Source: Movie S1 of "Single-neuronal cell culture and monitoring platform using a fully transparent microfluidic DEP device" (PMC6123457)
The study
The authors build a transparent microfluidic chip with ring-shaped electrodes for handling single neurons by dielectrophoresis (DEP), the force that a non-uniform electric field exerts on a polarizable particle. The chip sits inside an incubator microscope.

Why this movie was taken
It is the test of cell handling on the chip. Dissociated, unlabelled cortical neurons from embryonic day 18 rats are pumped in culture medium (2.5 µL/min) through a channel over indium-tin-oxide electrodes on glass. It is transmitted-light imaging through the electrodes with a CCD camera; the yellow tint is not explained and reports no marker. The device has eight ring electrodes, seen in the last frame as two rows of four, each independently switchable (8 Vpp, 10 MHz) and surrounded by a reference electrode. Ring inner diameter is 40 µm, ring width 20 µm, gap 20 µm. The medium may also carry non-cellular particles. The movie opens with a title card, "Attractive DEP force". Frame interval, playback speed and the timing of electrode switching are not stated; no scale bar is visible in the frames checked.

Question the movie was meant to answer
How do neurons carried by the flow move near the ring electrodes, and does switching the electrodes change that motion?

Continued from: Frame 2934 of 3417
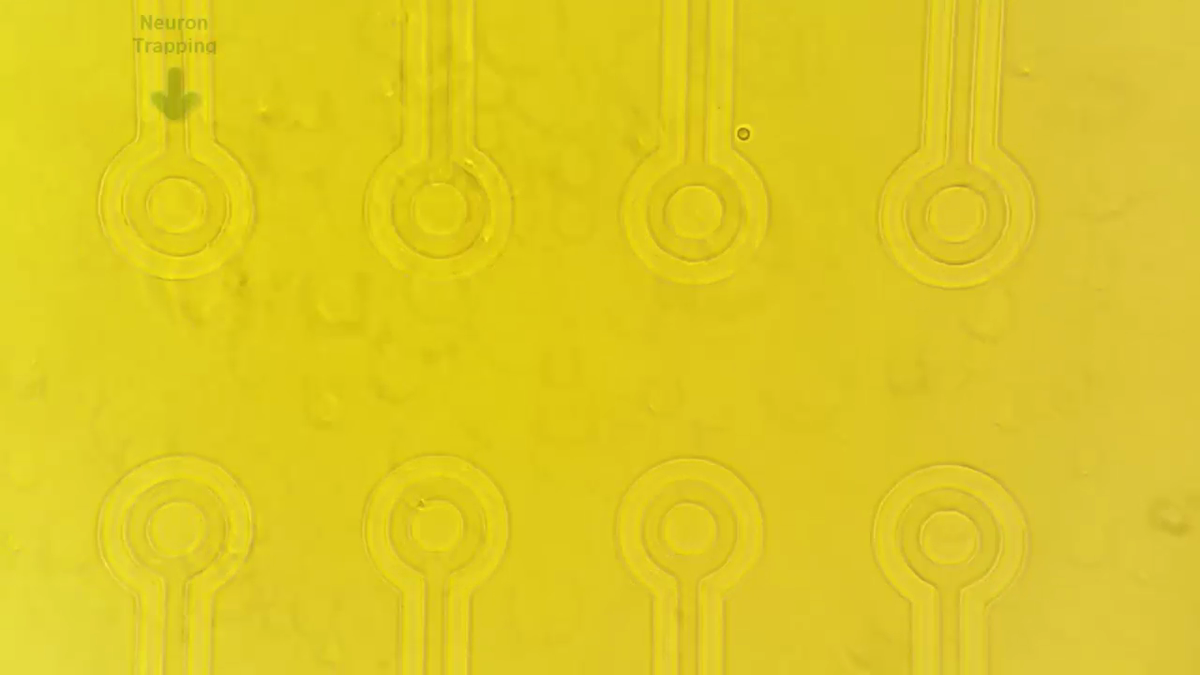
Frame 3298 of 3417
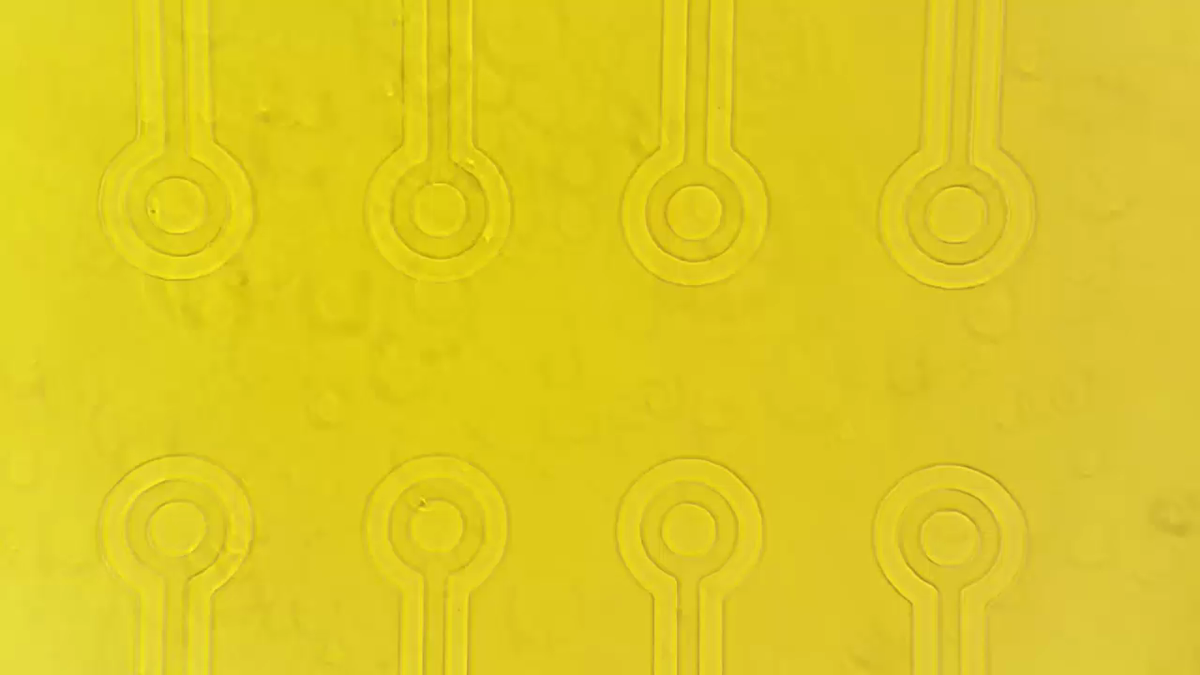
The fourth ring captures this soma after the second and third leave its path unchanged, so each ring seems to act only when selected. The medium carries the cell at about 1.3–1.7 µm per frame over both upstream feed-line necks, its offset staying near 55 µm. The third ring earlier pulled a soma inward from a similar offset, so an inactive electrode probably explains this pass. Channel shape or uniform drag alone does not.

At the fourth ring the soma stays on its path as far as the neck, then turns sharply: in about 24 frames it moves some 44 µm inward and 30 µm downstream, at up to 3 µm per frame, about twice its drift, ending inside the opening. It then slides from oblique to almost directly downstream, staying about 17 µm from centre for the next 30 frames or more. Drag pushing it along a field barrier (negative DEP) would do this, but so would sliding along an attractive edge. Crossing the electrode at speed still favours the barrier.

The cell appears as a small dark dot from the moment it turns, probably through a change in height rather than shrinkage. No release is yet seen.

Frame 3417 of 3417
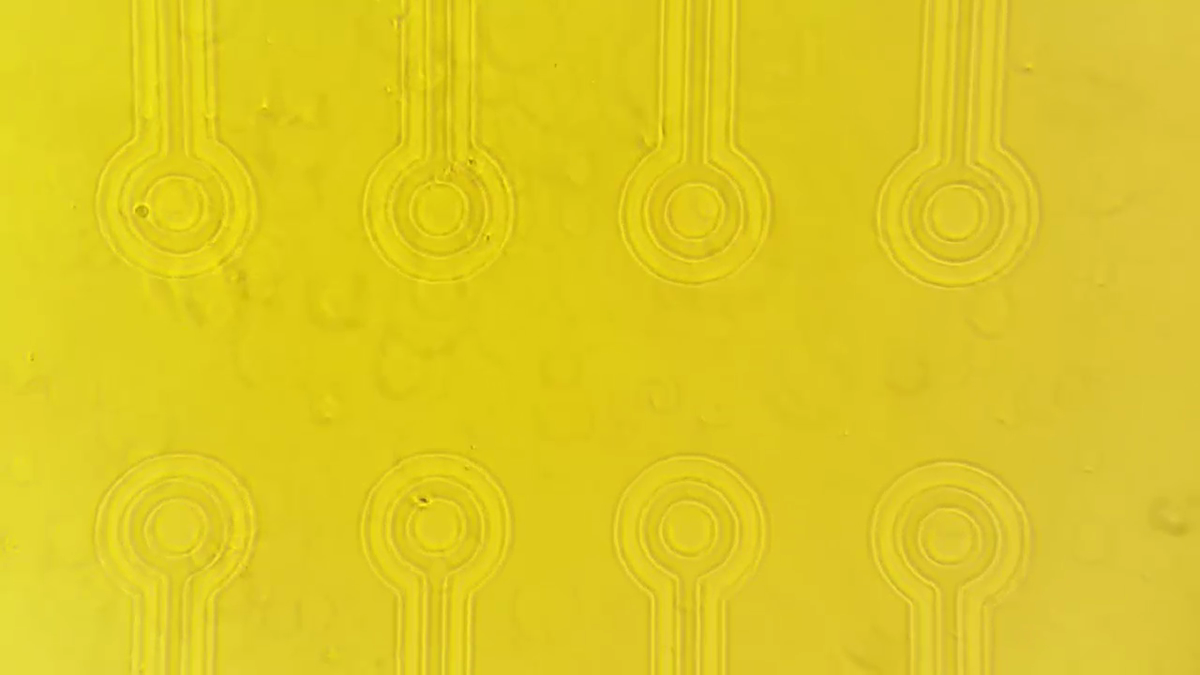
The fourth ring still holds the soma, although drag wins a little ground. The cell stays about 16–18 µm downstream of centre for some 45 frames, creeps to about 25 µm over the next 50, then nearly stops just past the inner electrode edge. Even at its fastest it moves roughly 0.2 µm per frame, against 1.3–1.7 in free drift. Focus shifts over the same frames and could account for some of this, but a particle stuck at another ring shows no such downstream shift. A tiny speck, if the same one in successive views, still travels downstream at about 4 µm per frame, so flow probably continues.

A shallow weak-field pocket (negative DEP) yielding to drag fits, as do edge attraction or growing adhesion. As focus moves off the electrodes, the dark dot becomes a crisp, round soma about 10 µm wide, so it had not shrunk.

The movie ends without a release. Across trials, sideways captures, repeated releases and undeflected passes strongly support switchable trapping. Inward surges favour negative DEP, but levitation and neuronal viability are untested.

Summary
Drag from the medium carries rounded neuronal somata along, while a local force near a selected ring can hold them. An energized ring should polarize a cell, and the uneven field then pulls on that dipole; the neuron itself is passive. The frame interval is unknown, so times are frame numbers. The first candidate soma is caught by frame 323, then passes through four rings by 897, with release from the first three. A second moves along the other row from about 1051 to 1653, while a rod beside it is thrown back upstream at its first ring (1051). Later trials show a third soma caught by 1877, an aggregate by 1954, and somata drawn in from off the midline by 2332, 2605 and 2850. The last soma passes two rings undeflected, is caught by 3298, and is still held at 3417. Held cells usually rest downstream of the ring's centre, so drag probably sets part of their position. Their outlines stay rounded, apart from focus effects.

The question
The movie answers this largely. Somata drift with the flow, then turn or surge into a ring, stop, and in early trials move on (323–897, 1051–1653). Sideways captures (2332, 2605, 2850) cannot come from uniform drag, and tracers moving past held cells (582, 1653, 2605, 2850) rule out stopped flow there. The undeflected passes before 3298 act as controls. Switching is not displayed, but the rod's sudden upstream retreat as the soma enters the ring (1051) very probably marks a switch-on. Somata often cross the inner electrode edge at up to twice their drift speed and brake inside (582, 897, 1205, 1499, 1653), as a push into a weak-field pocket (negative DEP) would do. Negative DEP has been used to hold other cells against flow, at a different frequency (PMC9333130), whereas a chip using low-conductivity sucrose pulled neural cells to its electrodes by positive DEP (PMC10565505). Rests at the edge (897, 3417) keep force direction from being settled.

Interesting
1. The same soma survives repeated capture and release as a compact, round body (323–897). Brief exposure may spare the membrane and not promote adhesion. I am confident about shape, but not viability: trapped cell lines kept their dye for up to 5 minutes elsewhere (PMC9333130), but neurons exposed to strong fields swelled and died days later (PMC10565505). Dye exclusion, calcium imaging and later neurite growth, compared with unexposed neurons, would test this.

2. The ring holds a two-part aggregate and reorients it (1954–2122), and draws in a tiny particle (2605), yet drives off a rod just outside its gap (1051). The trap probably sorts by which side of the strong field a body is on, not by cell type. I am confident about the motions, less about identities. Nuclear and membrane stains, with bodies delivered at known positions, would help.

3. Somata rest anywhere from about 7 µm downstream of the centre (1205) to just past the inner edge (3417), and several change apparent size as they are caught (2332, 2850, 3298). Differences in size, height, membrane or cytoplasm could set how strongly each cell is held, but flow and switching time may explain it. This is a guess. Electrode-synchronized height imaging and frequency sweeps on individual cells, at fixed flow, would separate these and settle force direction.

